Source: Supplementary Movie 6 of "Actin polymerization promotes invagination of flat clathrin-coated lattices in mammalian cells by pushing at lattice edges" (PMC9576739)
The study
The authors use electron microscopy and live fluorescence imaging of cultured mammalian cells to ask what branched actin networks, which are made by the Arp2/3 complex, do at clathrin-coated structures on the plasma membrane.

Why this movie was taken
It is part of the live-imaging test of the Arp2/3 inhibitor CK-666 in intact cells. Human osteosarcoma U2OS cells carry RFP-tagged clathrin light chain at the endogenous gene (shown in grey; bright signal is clathrin). TIRF microscopy images mainly the cell surface next to the glass. Left panel, "U2OS control": DMSO (solvent). Right panel, "U2OS CK-666": 200 µM CK-666. Both were kept in low serum (0.1% FBS) and treated for 4 h before imaging. The printed clock (min:sec) runs from 00:00 to 10:00 over 151 frames, so about 4 s per frame if evenly spaced (the Methods say 2 or 3 s intervals). No scale bar is visible in the frames supplied.

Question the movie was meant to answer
What do clathrin-coated structures look like and how do they behave over 10 min, with and without Arp2/3 inhibition?

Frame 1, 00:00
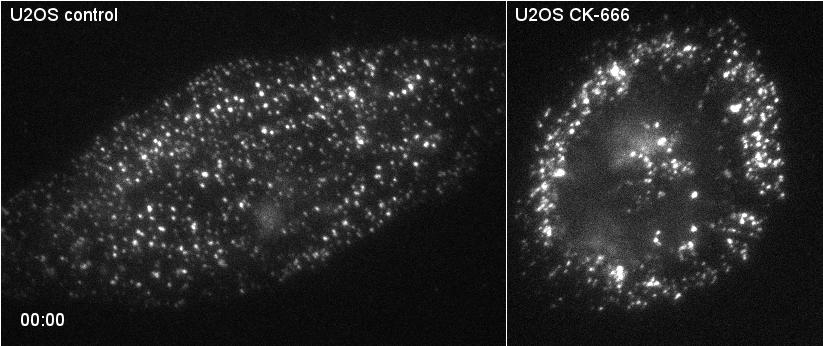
Each U2OS cell is assembling clathrin coats on the surface facing the glass. Adaptors recruit clathrin triskelia, which assemble into a lattice; the lattice normally curves into a pit, and dynamin cuts the neck to free a vesicle that soon uncoats. Because RFP sits on endogenous clathrin light chain, each spot's brightness roughly reports how much clathrin has assembled there. Arp2/3 nucleates branched actin, which in other cells is recruited mostly to coats that have stalled before scission and helps them finish (PMC9217951). CK-666 blocks that nucleation, so the comparison asks what coats do without new branches.

The drug has acted for 4 h, so this frame shows an adapted state, not the onset. The control cell spreads many separate, mostly diffraction-limited coats over its whole adherent surface, their unequal brightness fitting a mix of assembly stages and sizes. The CK-666 cell crowds its coats, often merging, into a peripheral band and a small central group, with a coat-poor zone between. They look brighter, though the two panels may be scaled differently. Its coats may be enlarged or clustered because they fail to finish or separate, but the zone could also be membrane lifted beyond TIRF reach in a less spread cell. The hazy central glow is probably deeper clathrin, perhaps at the Golgi. With one cell per condition and no elapsed time, neither turnover nor internalisation can be judged yet.

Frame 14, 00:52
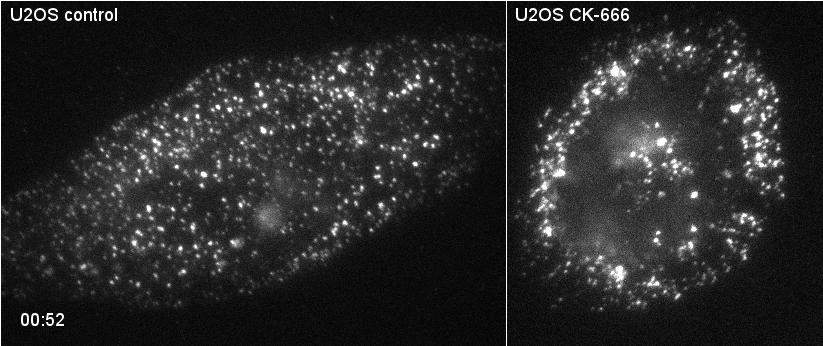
The control cell is remodelling part of its coat population while many brighter coats hold their places. Over 52 s, small dim clathrin spots change between the lasting ones, as expected if some coats are assembling while others abort or leave as vesicles, though I cannot assign a fate to each spot. Deeper clathrin moves too: the diffuse body beneath the central surface brightens within about 16 s, stays prominent, then dims somewhat, and a smaller patch appears beside it by 00:44. It is probably an endosome or Golgi-derived compartment drifting in and out of the evanescent field, since its blurred, broad signal does not resemble a surface coat.

The CK-666 cell keeps nearly the same map: its bright peripheral clusters, central group and coat-poor zone all persist. That fits slowed turnover without new branched actin, but 52 s is within the lifetime of many normal coats, so stalling is not yet shown.

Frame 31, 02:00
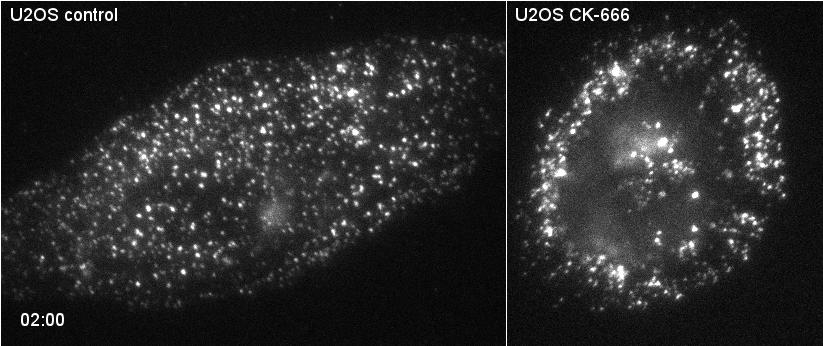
The control cell is turning over part of its coat population while the CK-666 cell hardly changes. Between 00:52 and 02:00 roughly a hundred new coats become detectable on the control surface, and about a fifth of those present at the start have gone by 02:00. Near the diffuse central body, one blurred clathrin patch tightens into a compact bright spot by about 01:28, then fades and is nearly gone by 02:00. It was already near full brightness when it appeared, rather than growing slowly, so a clathrin-bearing endosome approaching and then leaving the membrane is more likely than one lattice growing and budding. A bright coat nearer the upper edge also dims, while a patch toward the cell's right-hand part brightens. The deeper body brightens and dims repeatedly, supporting a compartment moving in depth rather than a growing surface coat.

The CK-666 cell retains about 96% of its starting coats in place and starts fewer than ten new ones in the same interval. Stalling therefore becomes more plausible, as CK-666 lengthens coat lifetimes in SK-MEL-2 cells (PMC7041948). However, many control coats persist too, and clusters could hide exchange or turnover within them.

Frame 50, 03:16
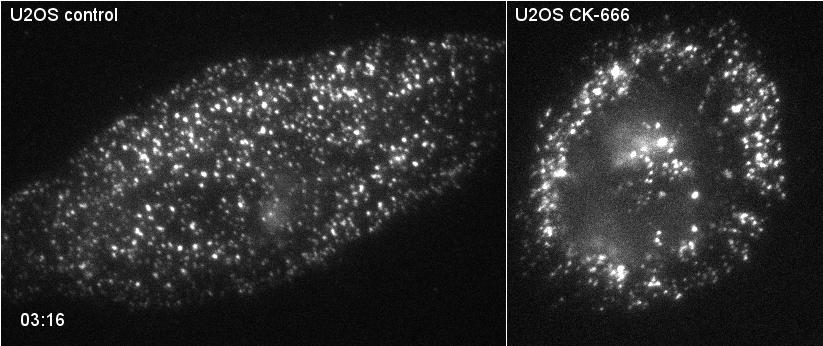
The control cell keeps exchanging clathrin on part of its surface while its most stable coats stay put. In one group of coats above the diffuse central body, the dominant spot is brightest around 02:12 to 02:20, then loses about a third of its signal by 02:40, leaving dimmer neighbours in the same place. Partial loss within a group would fit one pit budding from a shared site or beside a longer-lived lattice, but disassembly without budding would look the same here. Other bright spots nearby last the whole 76 s. The cell as a whole has also brightened by about a third since the start, but its diffuse signal rises along with its coats, so the surface or the focus has probably settled relative to the evanescent field rather than coats having grown everywhere. The deeper body brightens near 02:24, then becomes fainter and more spread out, still behaving like a compartment moving in depth.

The CK-666 cell again keeps its peripheral clusters, central group and isolated bright spots: about 94% of its starting coats remain, against about 72% in the control. Coats that last this long are more likely stalled or very slow, but steady brightness could still hide triskelion exchange or small vesicles budding from a lasting lattice.

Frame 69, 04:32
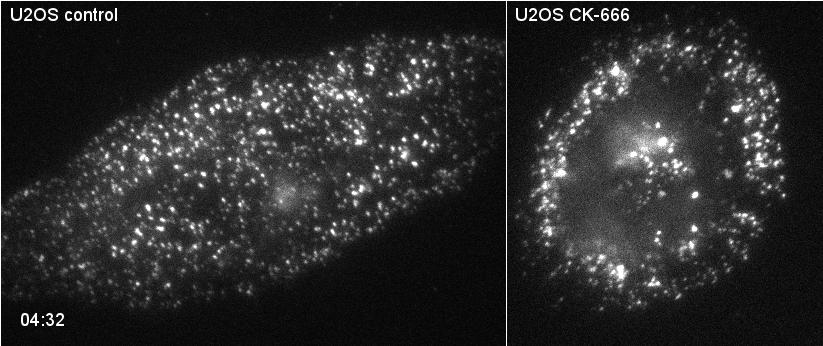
The control cell keeps reworking clathrin at individual sites within a largely stable coat population. Above the diffuse central body, one bright spot gains clathrin and by 04:08 looks elongated, then shrinks back to a compact, dimmer spot by 04:32. A second coat assembling beside the first and then leaving would fit, but so would a clathrin-bearing endosome passing close to the membrane. In the cell's right-hand part, a coat cluster dims by 03:40, a brief haze appears there near 03:52, and a compact spot then dominates. That haze suggests deeper clathrin can add to surface signal, so not every brightening is lattice growth. The central body nearly fades, returns by 03:52 and lies displaced by 04:32, again behaving like a mobile internal compartment.

The CK-666 cell still shows the same peripheral clusters, central group and isolated spots. Many have now persisted for over four and a half minutes, strengthening the case for stalled or very slow coats, although lasting control coats mean persistence alone is not unique to the drug.

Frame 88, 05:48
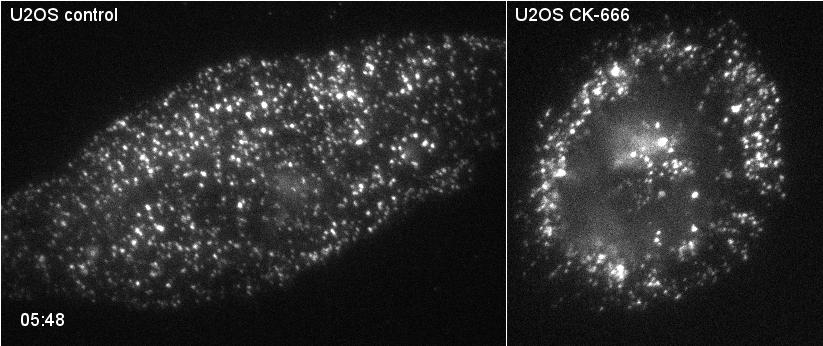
The control cell now shows one long-lasting coat losing nearly half of its clathrin quickly while other sites gain some. The compact spot at the upper-left border of the diffuse central body had stayed bright, with one dip, until 05:36, then fell by more than 40% to a dim remnant by 05:48. Such a fast, partial loss fits scission with some lattice left at the site; abrupt disassembly, or an endosome leaving the evanescent field, could look the same. To the lower left of the body, a lasting bright coat gains about a quarter over the last half minute, as a growing lattice would. The body itself fades within about 16 s of 04:32 and stays faint, while a hazy patch appears near the cell's left end, probably another deep compartment. Across the control surface roughly a hundred new coats start in this interval.

The CK-666 cell starts fewer than ten and still holds about 91% of its first coats in place. However, its coats along the right and lower margins are fading together: the lower-right cluster is about a quarter dimmer than at 02:00, while the upper-left clusters and central group hold their signal. A fade without movement, shared by one side of the cell, suggests that margin is lifting from the glass, though slow clathrin loss or bleaching may add to it. Slowed turnover remains the better reading for the coats themselves.

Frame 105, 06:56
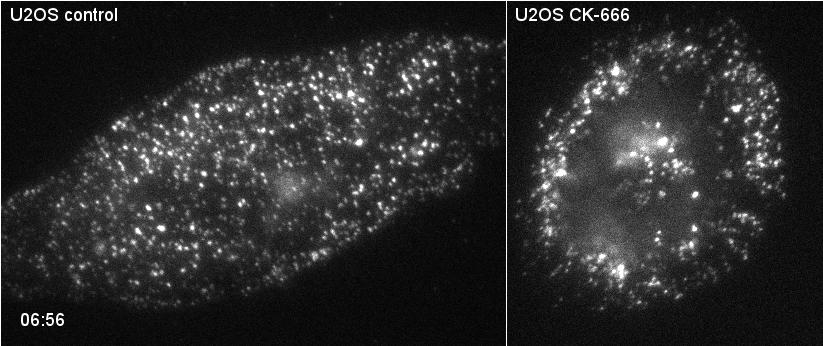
The control cell is building clathrin at some sites and losing it at others within tens of seconds. Above and to the left of the diffuse central body, one coat dims after 06:12, abruptly regains clathrin at about 06:36, holds it for some 12 s, then loses about half by 06:52. That could be successive pits forming at one hotspot, a lasting lattice gaining and shedding clathrin, or a brief visit by an endosome. Farther to the upper right, a lasting coat gains about a fifth of its signal by 06:44 and gives most of it back by 06:56. The spot at the lower left of the body, which had been brightening, now dims by 15 to 20% without vanishing. The body itself brightens unevenly by about a third, so the compartment has probably come closer to the membrane for now.

The CK-666 cell keeps its peripheral clusters, central group and most isolated spots, about 89% of its first coats, while very few new coats start. Diffuse signal strengthens locally inside its lower-left band, so deeper clathrin probably still moves while the surface coats stay put. This favours slow or stalled coats over a general arrest of clathrin traffic.

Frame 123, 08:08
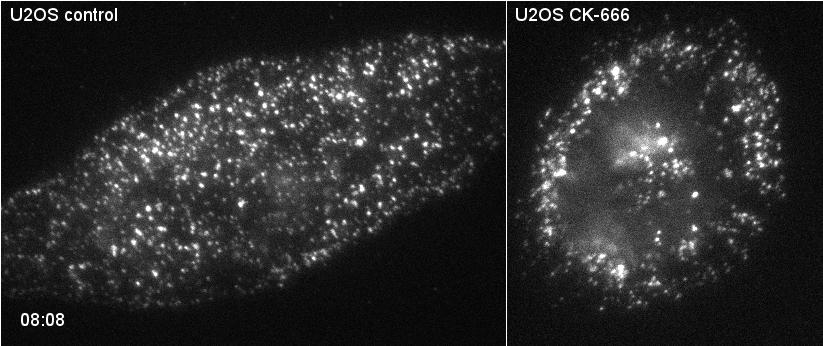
The control cell is adding clathrin at one site while a deeper clathrin compartment withdraws. To the lower left of the central body, the spot that was a loose pair at 06:56 gains about a quarter of its signal by 07:24, tightens into one bright spot by 07:32 and stays compact to 08:08. One lattice growing beside another, or two coats drawing together below TIRF resolution, would explain this, and recovery at the same site fits a hotspot or a lasting lattice better than a single pit. The central body spreads and dims by 07:20, with a weaker patch beside it, partly recovers at 07:56, then is faint at 08:08, so it still seems to move or change shape in depth.

The CK-666 cell keeps its peripheral clusters, central group and isolated spots, with about 87% of its first coats still present against about half in the control, and with deeper haze still present. Its right and lower margins go on fading without the coats moving. This extends the case for stalled or very slow coats without excluding hidden exchange.

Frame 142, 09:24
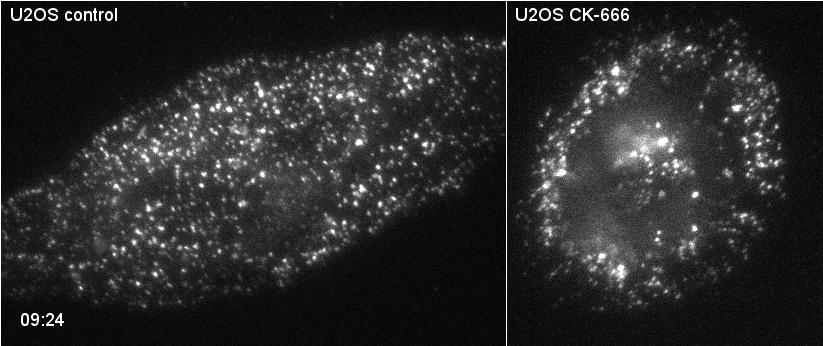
The control cell reshapes one of its lasting clathrin sites without emptying it. To the lower left of the diffuse central body, the compact spot stays bright to about 08:44, dips by about a fifth near 09:00 as it loosens into a cluster, and has recovered by 09:08, though the cluster is still loose at 09:24. Clathrin therefore spreads over two or more neighbouring coats more than it leaves; a small bud followed by regrowth would also give the dip. Near the upper edge, an adjoining pair starts to gain signal by 09:24, so assembly continues elsewhere, and about a hundred other coats start in this interval. The central body stays weak and spread out, still probably a compartment below the membrane.

The CK-666 cell keeps its peripheral clusters and most of its bright central and isolated spots, about 85% of its first coats, and again starts fewer than ten new ones. Its right and lower margins are now clearly dimmer than early in the movie, yet the coats there hold their positions, as they would if that membrane were lifting or the lattices were slowly losing clathrin. Its coats therefore look long-lived, probably stalled or very slow, although exchange or small buds within them would go unseen.

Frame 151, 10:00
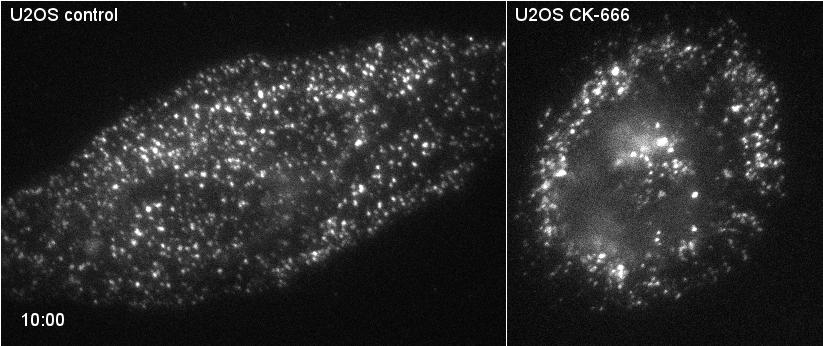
The control cell ends the movie still exchanging clathrin at some sites while many bright coats stay put. To the lower left of the diffuse central body, the lasting site holds its clathrin until about 09:40, then loses about a third within some 8 to 12 s and is still dim at 10:00 without vanishing. This step fits one bud leaving a lasting lattice, as non-terminal scissions do in other cells (PMC3323523), or one coat of the cluster disassembling. Near the upper edge, the adjoining pair becomes more than half brighter by 09:44, so clathrin is also being added, or a neighbour has merged with it. Near the cell's left end, the hazy patch strengthens again by 09:44 and remains, probably a deeper compartment approaching the membrane.

The CK-666 cell keeps most of its coats in place: about 84% of those present at the start have lasted ten minutes, against about half in the control. Small dim central spots and the lower-left haze still shift, so internal clathrin stays mobile beside long-lived surface coats, while the right and lower margins end much dimmer. This fits Arp2/3 branches helping coats finish or separate, but with one cell each, durable control coats and no marker of scission, the movie cannot show that CK-666 blocks scission.

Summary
Both U2OS cells assemble clathrin into coats on the surface facing the glass. A coat normally curves into a pit, is cut free by dynamin and uncoats; Arp2/3-branched actin is known elsewhere to help stalled coats finish (PMC9217951). At 00:00 the control cell spreads many separate coats of unequal brightness across its surface. Over ten minutes coats continually appear and disappear between lasting ones, and only about half of the first set lasts throughout. One coat loses nearly half of its clathrin between 05:36 and 05:48; another lasting site consolidates by 07:32, loosens without much loss near 09:00, then drops by about a third within 8 to 12 s after 09:40. The whole control cell also brightens by about a third in the first three minutes, probably as its surface or the focus settles. A diffuse central body repeatedly brightens, spreads and fades, probably an internal clathrin compartment moving in depth.

The CK-666 cell starts with bright, crowded coats in a peripheral band and a central group, separated by a coat-poor zone. About 84% of these coats last to 10:00 in place, and few new ones start, although small spots and deeper haze vary and the right and lower margins fade. Slow or stalled coats are the likeliest reading.

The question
The movie answers this well for these two cells, but not for the cause. Control coats are mostly separate and widely distributed, whereas the CK-666 cell has often merged coats at its periphery and centre (00:00, 02:00). Their behaviour differs more than their appearance: with the same detection rule, about 570 control coats both begin and end within the movie, with a median life near 95 s, against about 40 in the CK-666 cell, which shows roughly half as many coats at a time. Coats of matched apparent brightness and spacing also last longer under the drug. That fits slower turnover when Arp2/3 is inhibited, and in the same study's epsin-deficient fibroblasts the drug-treated cell also holds large, static coats while its control turns over. Lattice curvature and scission are not reported here, and clusters could hide exchange or budding. With one cell per condition, no pre-drug frames and a differently shaped treated cell, the cause remains open.

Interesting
First, the CK-666 cell keeps a coat-poor zone between its peripheral and central coats for ten minutes. The membrane there may lie beyond TIRF reach, or coats may be held at adhesions; in HeLa cells αvβ5 integrin anchors long-lived flat coats (PMC6148028). I am sure of the pattern, unsure of its cause. A membrane dye, interference reflection and αvβ5 labelling would distinguish these.

Second, the CK-666 cell's right and lower margins fade throughout the movie, the lower-right cluster by almost half, while the upper-left clusters and central haze do not. The coats keep their positions, so that side is probably lifting from the glass, although slow loss of clathrin without new branches is possible; bleaching alone should not be so one-sided. I am sure of the dimming. A membrane reference beside clathrin would test it.

Third, the CK-666 cell starts about 60 coats in ten minutes, against more than 750 in the control. Stalled coats may be holding the clathrin and adaptors needed for new ones, or branched actin may help coats begin; removing actin filaments with latrunculin also lowers new coat formation in fibroblasts (PMC3323523). I am confident of the difference between these cells, less so of its cause. Labelling AP-2 and following initiation just after drug addition and washout would test it.

